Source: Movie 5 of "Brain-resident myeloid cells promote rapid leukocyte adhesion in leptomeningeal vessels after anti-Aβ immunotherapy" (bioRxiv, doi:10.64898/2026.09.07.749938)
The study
The authors give anti-amyloid antibodies or control IgG to mice that model Alzheimer's amyloid disease, and use two-photon imaging through a cranial window in anaesthetised animals to follow brain microglia, blood vessels and peripheral immune cells.

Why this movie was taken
It belongs to the lecanemab experiment, in 9-12-month-old APP/PS1; Tmem119-tdTomato mice (tdTomato marks resident microglia) given a single 30 mg/kg dose of the mouse version of lecanemab. Mice were imaged before and 7, 18 and 48 h after dosing; which session this is is not stated. The text cites the movie for meningeal venous vessels. Fluorescent tomato lectin (LEL), injected into the blood before imaging, labels vessel lining and leukocytes. The movie has no legend: grey is probably lectin, and what magenta shows is not stated. Single panel, single imaging plane; methods give about 0.8 s per frame; the printed clock runs 0 to 36 s. Scale bar 20 µm.

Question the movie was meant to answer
How do lectin-labelled cells in and along the vessel behave over tens of seconds after antibody dosing?

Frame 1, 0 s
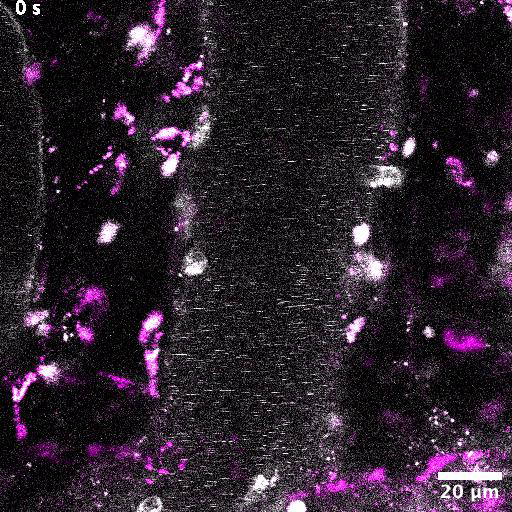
This is probably a meningeal vein, roughly 60 µm wide, draining blood across the brain surface, with the curved wall of a second vessel beside it. Endothelial cells line its lumen, and injected lectin binds their sugar coat and that of leukocytes. In venules generally, selectins slow passing leukocytes into rolling, then integrins can arrest them, letting them crawl and sometimes exit. Anti-amyloid antibody bound to vascular or parenchymal amyloid could inflame the endothelium through Fc receptors or complement and increase this recruitment; the movie tests how cells behave at the wall, though its session relative to dosing is unstated.

Blood is evidently flowing: the lumen is filled with short streaks, as expected when cells or other particles cross the scan line too fast to be imaged whole. Against that stream, several rounded lectin-positive cells, about 7-10 µm across, sit at both margins, consistent with leukocytes slowed or held at the endothelium. One frame cannot separate rolling from firm arrest, nor cells just inside the wall from those just outside.

Outside the lumen, elongated and beaded cells carry the second, unidentified signal, some with lectin signal too. They could be perivascular or meningeal macrophages, but the marker does not establish that.

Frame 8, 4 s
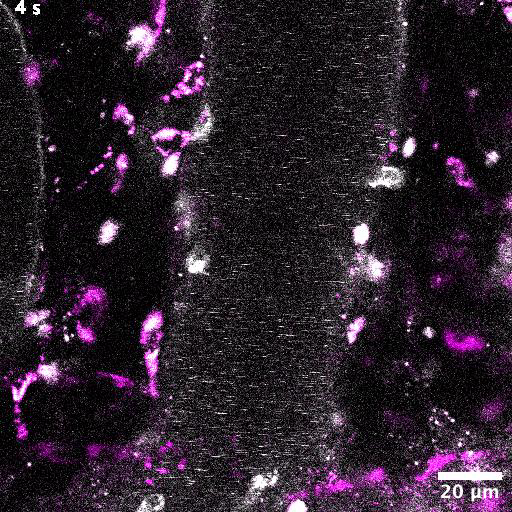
The cells at the wall are held in place, while others pass them up the vessel more slowly than the main stream. Over 4 s the rounded lectin-positive cells along both margins shift by no more than about a micron as blood keeps streaking past. That argues against rolling, which in venules typically carries leukocytes several microns per second or faster. For those inside the lumen, integrin-mediated adhesion is the likely explanation; crawling at several microns per minute would barely show yet, and some may lie just outside the wall.

Twice, a lectin-positive cell near the lower edge (clock 0 and 2 s) is followed in the next scan by a rounded one, 7-9 µm across, about 20 µm farther up the lumen, then gone. If each pair is one cell, it moved at about 30 µm/s at the clock's 0.7 s per scan, within the roughly 5-60 µm/s reported for rolling in mouse mesenteric venules (PMC3919751). This is the first hint that flow runs up the vein. A second cell accompanies the first at 1 s. By 4 s a faint lectin-positive patch has shifted about 19 µm from the lower left toward the left margin, perhaps an out-of-focus cell. Nothing is seen crossing the wall, and the second-signal cells outside it keep their positions.

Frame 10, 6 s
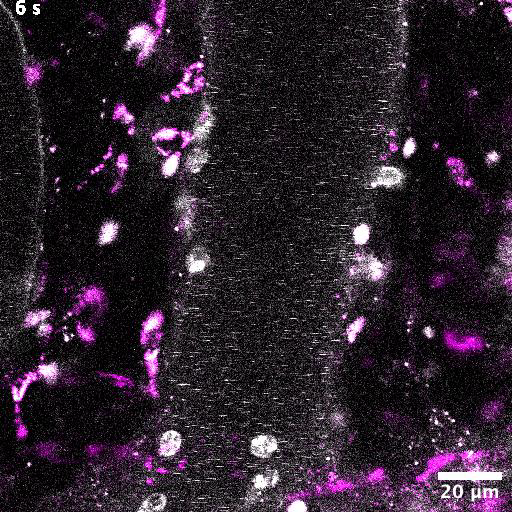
More leukocytes are probably rolling along this vein, with the same upward direction. At 5 s, two lectin-positive cells lie at the lower edge of the field; by 6 s both places are empty and two rounded cells, about 9 µm across, sit about 20-22 µm farther up the vessel. If these are the same two cells, they moved at about 30 µm/s or somewhat more, since the edge cut them at first; that is plausible for selectin-mediated rolling in venules. Each is imaged whole amid streaked blood, as expected at that speed. The one that looks central probably touches the vessel roof or floor near this plane.

The faint patch approaching from the lower left has probably reached the left margin as a soft cell at 5 s, about 27 µm on, at 39 µm/s. By 6 s that spot is empty, and a rounded cell has appeared higher on the same margin, just upstream of an adherent, crescent-shaped cell. Linking these would need nearly 90 µm/s, close to free drift, so it is possible but unproven. The held cells along both margins stay put, so moving and probably adherent leukocytes share this vessel.

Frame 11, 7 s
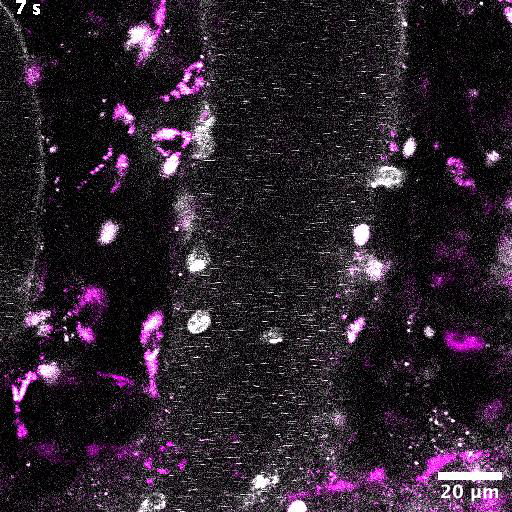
Leukocytes are probably still rolling along this vein, and a third consecutive position strengthens the case for direction and flow. If the two rounded cells seen at 6 s are the same pair, they advanced about 39 and 34 µm up the vessel in one scan, roughly 55 and 48 µm/s. That is faster than the previous step. Uneven speed is typical of rolling, as selectin bonds form and break, but loss of wall contact could also do this. The margin cell stays whole and is now approaching a held leukocyte downstream. The central one looks dimmer and partial, probably because it is leaving the focal plane.

Higher on the same margin, the rounded cell that had just arrived advanced only about 4-5 µm, roughly 6 µm/s, as expected of slow rolling with many bonds. Its outline now overlaps the upstream end of the crescent-shaped adherent cell, which has not moved off its place. The other wall cells stay put.

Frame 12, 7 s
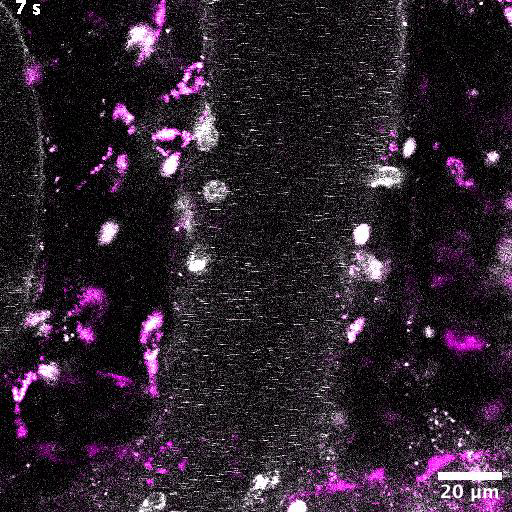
Leukocytes on this margin are probably in different adhesion states, some travelling and some held. If the rounded cell now beyond the held one is the same traveller, it covered about 42 µm in one scan, roughly 59 µm/s, similar to its previous step and still whole. That consistency supports upward flow and suits fast rolling on weak, short-lived selectin bonds, though near-wall drift with only brief contact is also possible. The held cell did not shift, so probably firmer, integrin-type adhesion keeps it in the same stream. A straight path between the traveller's two positions would overlap the held cell, so it probably went around it or passed at another depth. It now looks dimmer, perhaps partly out of the plane.

The central cell is gone, having moved on or left focus. Higher on this margin, the slow roller advanced another 2-3 µm, about 4 µm/s, and lies over the crescent-shaped adherent cell, so the two outlines read as one rounder body. The other wall cells and the second-signal cells keep their places.

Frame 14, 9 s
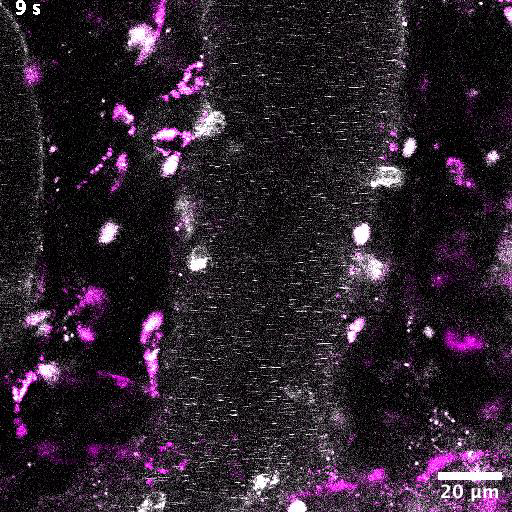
Two leukocytes now behave as slow rollers on the same sticky stretch of the left margin. The rounded cell beyond the held one advanced only about 4-5 µm in one scan and, if a fainter patch is the same cell, about 10 µm in the next, or roughly 6 and then 15 µm/s. That is slow for a cell carried freely by this stream, so selectin bonds are probably braking it. As it fades it shifts inward, perhaps following the wall's curve out of the plane or letting go. Either it braked abruptly from nearly 60 µm/s, or the link across the held cell joined two different cells, so that speed is less secure.

Just downstream, the other slow roller advances about 3 µm per scan, near 4 µm/s, sliding along the crescent-shaped adherent cell until it bulges on the lumen side. This is far faster than integrin-based crawling (about 10 µm/min for neutrophils in cremaster venules, PMC4007766), so it is slow rolling, perhaps partly on the adherent cell itself. The held cells stay put. A faint patch appears in the lower lumen, possibly another out-of-focus cell.

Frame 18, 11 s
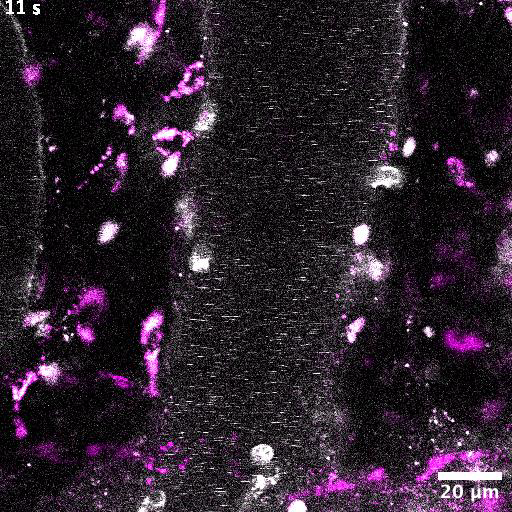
Another leukocyte is probably rolling along the vein's right-hand wall and out of view, with the same upward flow. The faint patch in the lower lumen does look like a cell: it sharpens into a lectin-positive ring with a bright spot, advancing about 14 µm in one scan, then fades beside the held margin cells about 36 µm farther along, and is gone. That is roughly 20, then 50 µm/s, if these are one cell. The jump suits unevenly braked rolling, though weaker wall contact or a change of depth could contribute. A new whole, rounded cell, about 8 µm across, now lies just beyond a held cell in the lower lumen, having probably come in from the lower edge at about 25 µm/s or more.

On the sticky stretch of the left margin both slow rollers are gone, so braking there was temporary. The crescent-shaped adherent cell they passed is again seen alone. It has itself shifted about 2 µm downstream since 4 s, roughly 15 µm/min, a pace typical of integrin-based crawling rather than rolling. The other held cells show little change; none visibly crosses the wall.

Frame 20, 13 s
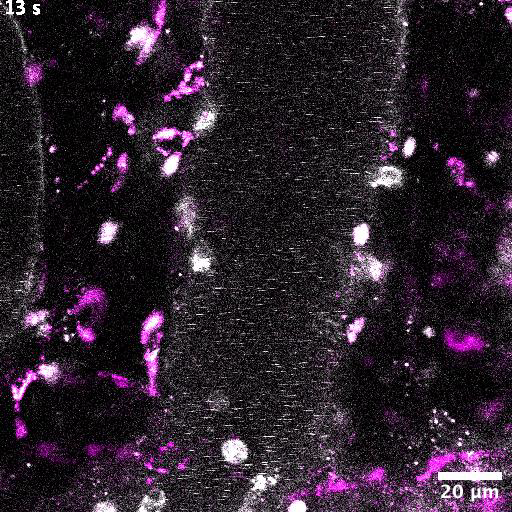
Leukocytes keep arriving from the upstream end of the vein, and their shared fading suggests they roll along a roof or floor that slopes out of the imaging plane. The rounded cell near the lower held cell is gone; if a dim patch about 31 µm up the lumen was that cell, it moved at about 45 µm/s while losing focus. Two more lectin-positive cells then entered at the lower edge, and probably became the sharp cell, about 9 µm across, and the faint patch ahead of it, having moved roughly 30 and 45 µm/s. Unequal speeds favour rolling with different braking, though cells drifting at different depths could look alike. Their slanting paths may mean a tributary joins here. Another cell now sits at that edge.

The crescent-shaped adherent cell on the left margin shows no step between these scans beyond measurement error, as expected at a crawling pace. The other held cells, and the second-signal cells outside, stay put.

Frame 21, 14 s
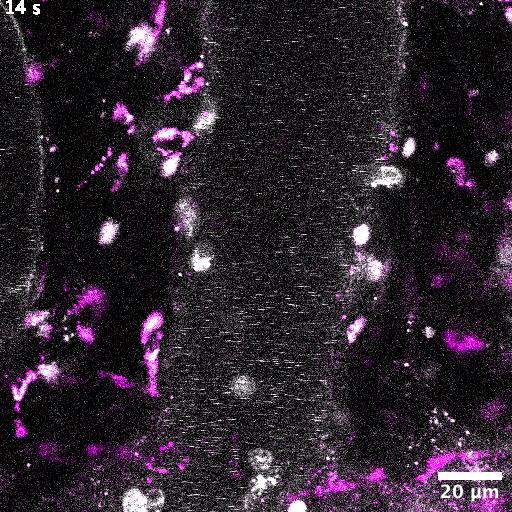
Leukocytes keep rolling in from the upstream end, and a repeated pattern of dimming strengthens the idea that their wall slopes out of the plane. The sharp cell probably advanced about 21 µm, or 30 µm/s, the same as its previous step, and dimmed to a soft disc near the level where the cell ahead of it had been faint; that cell is no longer clearly visible. A new ring-shaped leukocyte lies just beyond the lower held cell, where another appeared at 11 s, so cells may share a route past it. It probably came from a small bright cap at the lower edge one scan earlier, at 23 µm/s or more.

At the lower edge, a bright leukocyte has shifted at least 9 µm and now abuts a stationary ring-shaped cell. The edge cuts it, so its true path and speed are uncertain; an approach from the far side of the ring-shaped cell would support a tributary joining here. Contact does not show that the cells adhere to each other.

The adherent cells on both margins show no visible step in this one scan, consistent with firm adhesion or very slow crawling.

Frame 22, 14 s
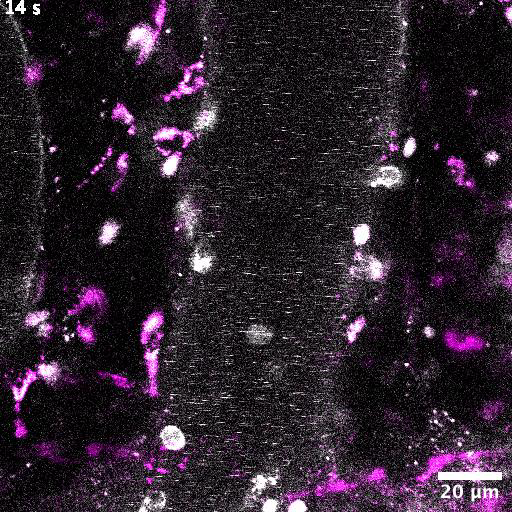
Leukocytes keep streaming up the vein at different speeds, and the contact at the lower edge proved brief. The bright leukocyte that abutted the ring-shaped cell has probably become the sharp cell, about 9 µm across, some 23 µm farther along, near the left margin. It moved at roughly 33 µm/s and turned downstream, while its neighbour stayed. That fits a roller or near-wall cell joining the main stream, rather than lasting adhesion between the two cells.

Mid-lumen, the soft disc probably advanced 17 µm, or 24 µm/s, a third similar step that supports steady rolling. The ring-shaped cell has gone, and a faint patch 29 µm ahead may be it, at about 40 µm/s. This patch is dimmer than the disc although it lies upstream of it, so a sloping wall alone does not explain the fading; faster cells may be lifting off the wall.

A new leukocyte appears at the lower edge. The held cells stay put.

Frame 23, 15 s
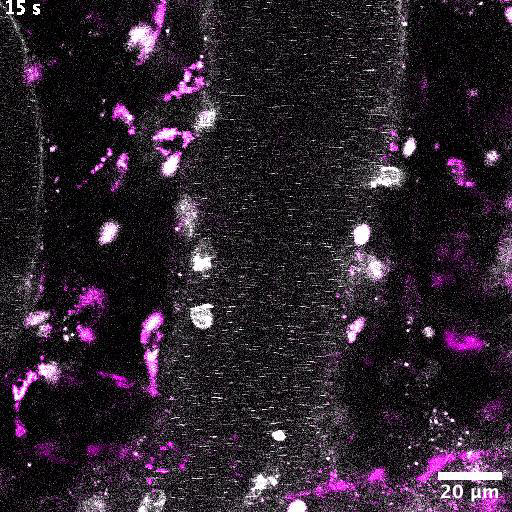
The leukocyte that joined from the lower edge is probably still speeding up as it follows the left margin, which suggests its braking bonds are weakening or it is entering faster flow. If the whole cell now just upstream of a held leukocyte is the same one, it advanced about 39 µm, or 56 µm/s, after a step of about 33 µm/s. It stays sharp and near the wall, so fast rolling or near-wall drift both fit; its flattened top may be motion during the scan rather than deformation.

The mid-lumen disc and the patch behind it are gone, carried on or out of focus. One of the two cells at the lower edge stays, while the other may be the bright body now about 22 µm farther up, at roughly 32 µm/s. At only 3-4 µm across, that body could be a leukocyte's cap cut by the plane, or a platelet clump. A new blurred patch beside the ring-shaped cell fits another arrival through the suspected tributary. The held cells stay put.

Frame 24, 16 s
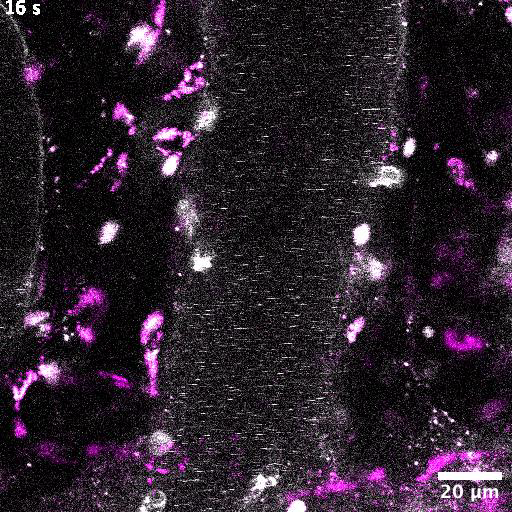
Leukocytes keep entering through the suspected tributary. The blurred patch beside the stationary ring-shaped cell at the lower edge is gone, and a soft, rounded cell about 8 µm across now sits at the left margin, some 29 µm farther in. If they are the same cell, it moved at about 41 µm/s, past a neighbour that did not shift, so this route probably carries both moving and adherent cells. It overlaps the second-signal cells there, but that may only reflect depth.

The fast margin leukocyte has left view. At its last speed it would have passed the held cell just ahead of it, which has not shifted, as expected of firm adhesion. The small bright body is also gone, so its identity stays open.

A faint lectin outline appears just beyond the lower held cell, where rings showed at 11 and 14 s. This weakly supports a shared path, though that cell's own edge could be responsible. The other held cells stay put, and none visibly crosses the wall.

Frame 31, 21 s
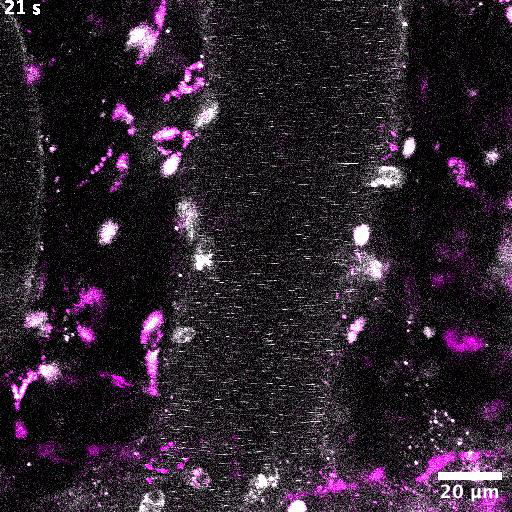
Leukocyte traffic along this vein comes in bursts, while adhesion persists. The soft cell at the left margin is gone at the next scan, and a flattened lectin-positive streak lies just upstream of a held cell. If they are the same cell, it covered about 51 µm at over 70 µm/s, and the flattening probably means it was moving faster still while being scanned, close to free flow; the held cell did not shift. For about 2 s few or no whole cells are then evident in the lumen although blood keeps streaming, so the lull probably reflects sparse arrivals.

From 19 s faint cells reappear at the lower left, one lies in nearly the same place on the left margin at 20 s, and it probably moves about 32 µm by 21 s, or 46 µm/s, supporting a shared route. Another new cell, entering at the lower edge at 19 s, advances only about 6 µm per scan, 8-9 µm/s, consistent with strong braking. It carries the second signal too, so that signal may not be confined to stationary cells outside the vessel; a blood-borne myeloid cell or autofluorescence are possibilities. No cell visibly crosses the wall.

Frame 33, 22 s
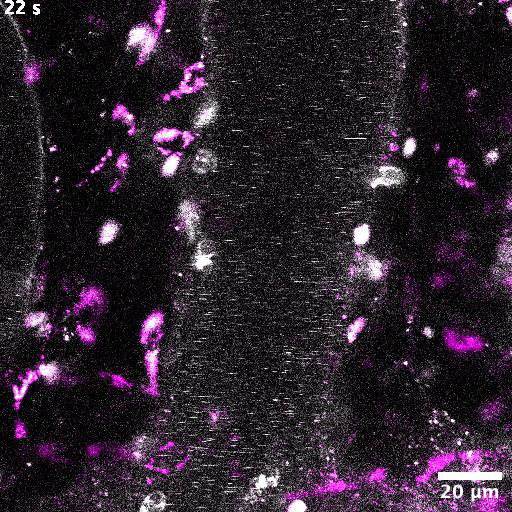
A leukocyte has probably braked hard on the same sticky stretch of the left margin where others slowed at 6-9 s, so local adhesiveness may be higher there. If the soft margin cell seen at 21 s is the rounded one now just upstream of the crescent-shaped adherent cell, it covered about 52 µm in one scan, over 70 µm/s, passing two held cells, then only 3 µm in the next, about 4 µm/s. That fits a near-wall cell recaptured by selectins or activated toward arrest, though two different cells could be involved.

The cell with both signals advanced about 11 then 9 µm, roughly 16 and 12 µm/s. It shrank to a small second-signal spot, probably as it left the plane. The two signals moving together make a blood-borne cell likelier, though not its type.

A soft lectin-positive patch near the lower left, perhaps displaced about 19 µm toward the vein, supports the suspected tributary. The other held cells stay put.

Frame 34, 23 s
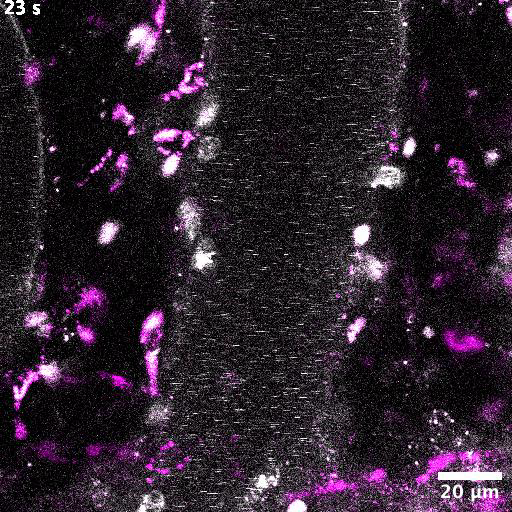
The leukocyte on the sticky stretch of the left margin is now probably rolling slowly rather than arresting. It advanced about 4 µm, or 6 µm/s, close to its previous step, as expected if selectin bonds keep braking it with each new contact. It dims and shifts slightly into the lumen as it nears the crescent-shaped adherent cell, much as the slow rollers did at 7-9 s, so they may follow the same curve of wall. The downstream cell shows no visible step.

The soft cell from the lower left probably moved about 12 µm, or 17 µm/s, and turned downstream beside the elongated second-signal cells, where others appeared at 16 and 20 s. This strengthens the tributary reading. Another faint ring-like patch behind it may be the next arrival.

The small second-signal spot has probably become a dim, broader patch about 13 µm farther on, at 19 µm/s, which again suggests a blood-borne cell leaving focus.

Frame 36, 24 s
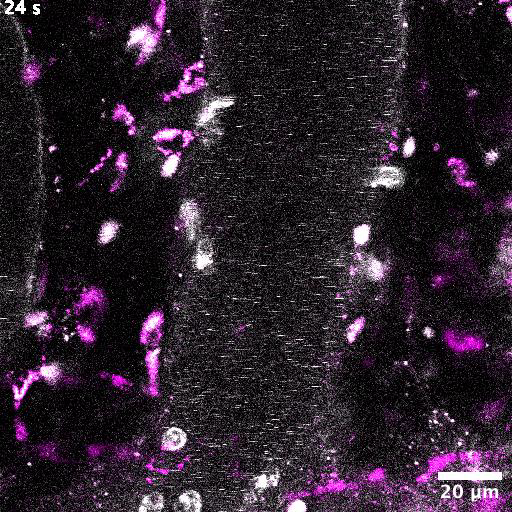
Leukocytes now arrive in quick succession through the suspected tributary, and each joins the vein along the same left margin. The soft cell there probably advanced about 31 µm in one scan, or 44 µm/s, then left its spot, while the faint cell behind it apparently followed at a similar speed. By 24 s a sharp, ring-shaped leukocyte lies at this junction and another sits beside the stationary ring-shaped cell at the lower edge; one of them probably came from the far side of that held cell, but which is unclear.

On the sticky stretch, the slow roller advanced only about 2-3 µm in each scan, 3-4 µm/s, so braking persists, and it has begun to overlap the crescent-shaped adherent cell. A flattened streak now reaches into the lumen from that cell's far end. It is probably a separate fast cell compressed by the scan as it passes in front, since the adherent body keeps its own outline; flow stretching it is less likely.

Mid-lumen, the dim second-signal patch continues at roughly 8 then 14 µm/s, strengthening the case for a blood-borne rolling cell.

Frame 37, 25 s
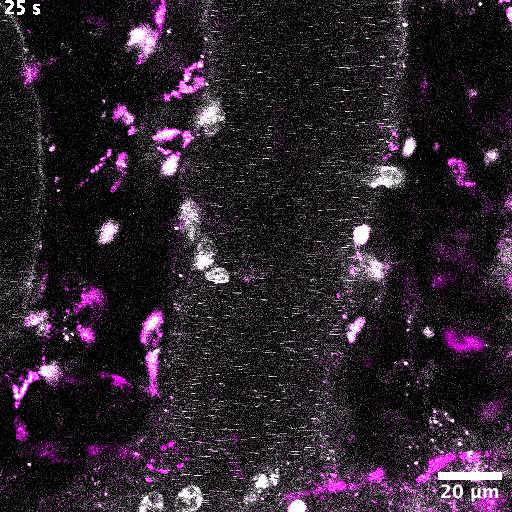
A leukocyte has probably broken from the tributary junction into near-free transport. The sharp ring at the junction is gone, and a whole ring lies just upstream of a held cell on the left margin. If they are the same cell, it covered about 53 µm in one scan, about 75 µm/s, too fast for strong selectin braking. Its flattened outline may come from motion during the scan rather than shear. The second-signal fragments it overlapped stay behind, so they belong to neighbours, not to this cell.

Farther downstream, the streak is gone and the adherent cell's own oblong body remains, so a fast cell passing in front explains it better than flow stretching an anchored leukocyte. The slow roller has advanced to overlap this cell on its lumen side, where its rounded edge bulges out, as an earlier roller's did at 8-9 s.

Mid-lumen, the second-signal patch probably advanced about 16 µm, or 22 µm/s, again consistent with a rolling blood-borne cell. The other held cells stay put, including both rings at the lower edge, so the newer arrival there has at least paused.

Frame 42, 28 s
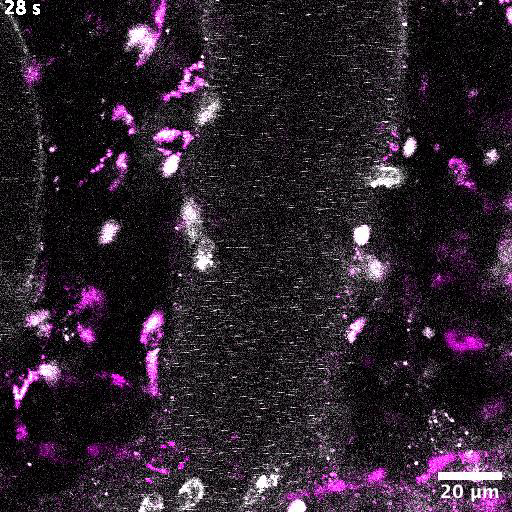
The sticky stretch of the left margin brakes one leukocyte after another and then lets them go, leaving the adherent cell behind. At 25 s a ring lies just downstream of that cell and a soft patch just upstream. The ring is probably the slow roller emerging from the overlap, about 8 µm on at roughly 12 µm/s, and the patch the cell that raced in from the tributary, at about 60 µm/s; the reverse would need about 80 µm/s and a roller slipping backward. The patch then advanced only about 5 µm, near 7 µm/s, so it was braked too, before a flattened streak appeared beyond the adherent cell, as if released into fast flow. From about 28 s only the adherent cell's slanted body remains; it keeps inching downstream at a crawling pace.

No new whole cell enters the lumen after about 26 s although blood keeps streaming, another lull between bursts. The second-signal patch in mid-lumen is lost from view. At the lower edge both rings remain, but the newer one turns oval and creeps about 1.5 µm downstream in some 3 s, as a crawling cell would. None visibly crosses the wall.

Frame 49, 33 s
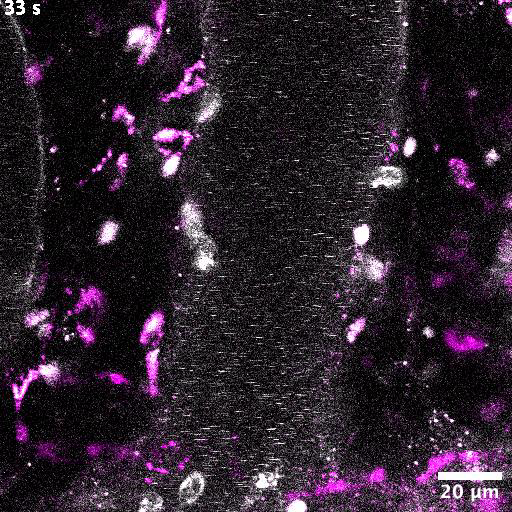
Leukocyte traffic has become sparse, with a few single cells rolling up the vein while the adherent ones hold or crawl through about 5 s of continued flow. A dim, ring-like cell about 6-7 µm across appears in mid-lumen at 30 s and then leaves view; a flattened streak low in the lumen one scan earlier may be the same cell moving fast, at about 70 µm/s, but the link is weak. At 31 s a bright whole cell enters beside the rings at the lower edge. It is probably the soft cell about 20 µm up the lumen in the next scan and the fainter patch 17 µm beyond that, at roughly 28 and 25 µm/s, then it is gone. That speed matches the earlier mid-lumen rollers, and fading along the same route again fits a wall sloping out of the plane, or loss of wall contact.

The adherent cell on the left margin, now a slanted body with no passing cell over it, shifts downstream by nearly a micron, and the newer ring at the lower edge by about 2 µm. Both rates, roughly 11 and 20-25 µm/min, fit crawling after arrest better than a fixed position; the older ring beside it does not move. No cell visibly crosses the wall, and second-signal cells outside stay put.

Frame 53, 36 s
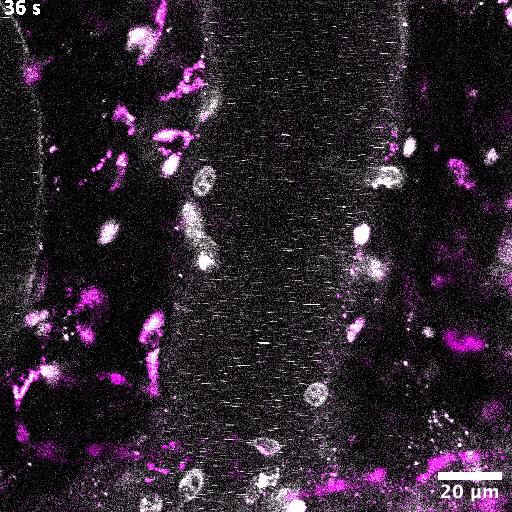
The lull ends with another burst of leukocytes, so the vein closes the movie with rolling or drifting cells passing adherent ones. From 34 s a leukocyte settles at the lower edge beside a bright stationary cell and stays there for the last 2 s, while a faint patch edges in from the lower left. At 35 s three whole cells show in the lumen. The one at the left margin probably becomes the sharp ring about 45 µm farther along, at 65 µm/s, having passed two held cells. It now lies on the sticky stretch just upstream of the crescent-shaped adherent cell, but the movie ends before showing whether it brakes there. Near the right wall another, faintly visible one scan before, advances about 12 then 14 µm, a steady 18-20 µm/s consistent with stronger braking; the dim mid-lumen cell is lost.

A flattened cell carrying both signals appears beyond the lower held cell, strengthening the case that some second-signal cells are blood-borne. The right-margin cells stay put, and no cell visibly crosses the wall. This alone cannot show that antibody caused the adhesion.

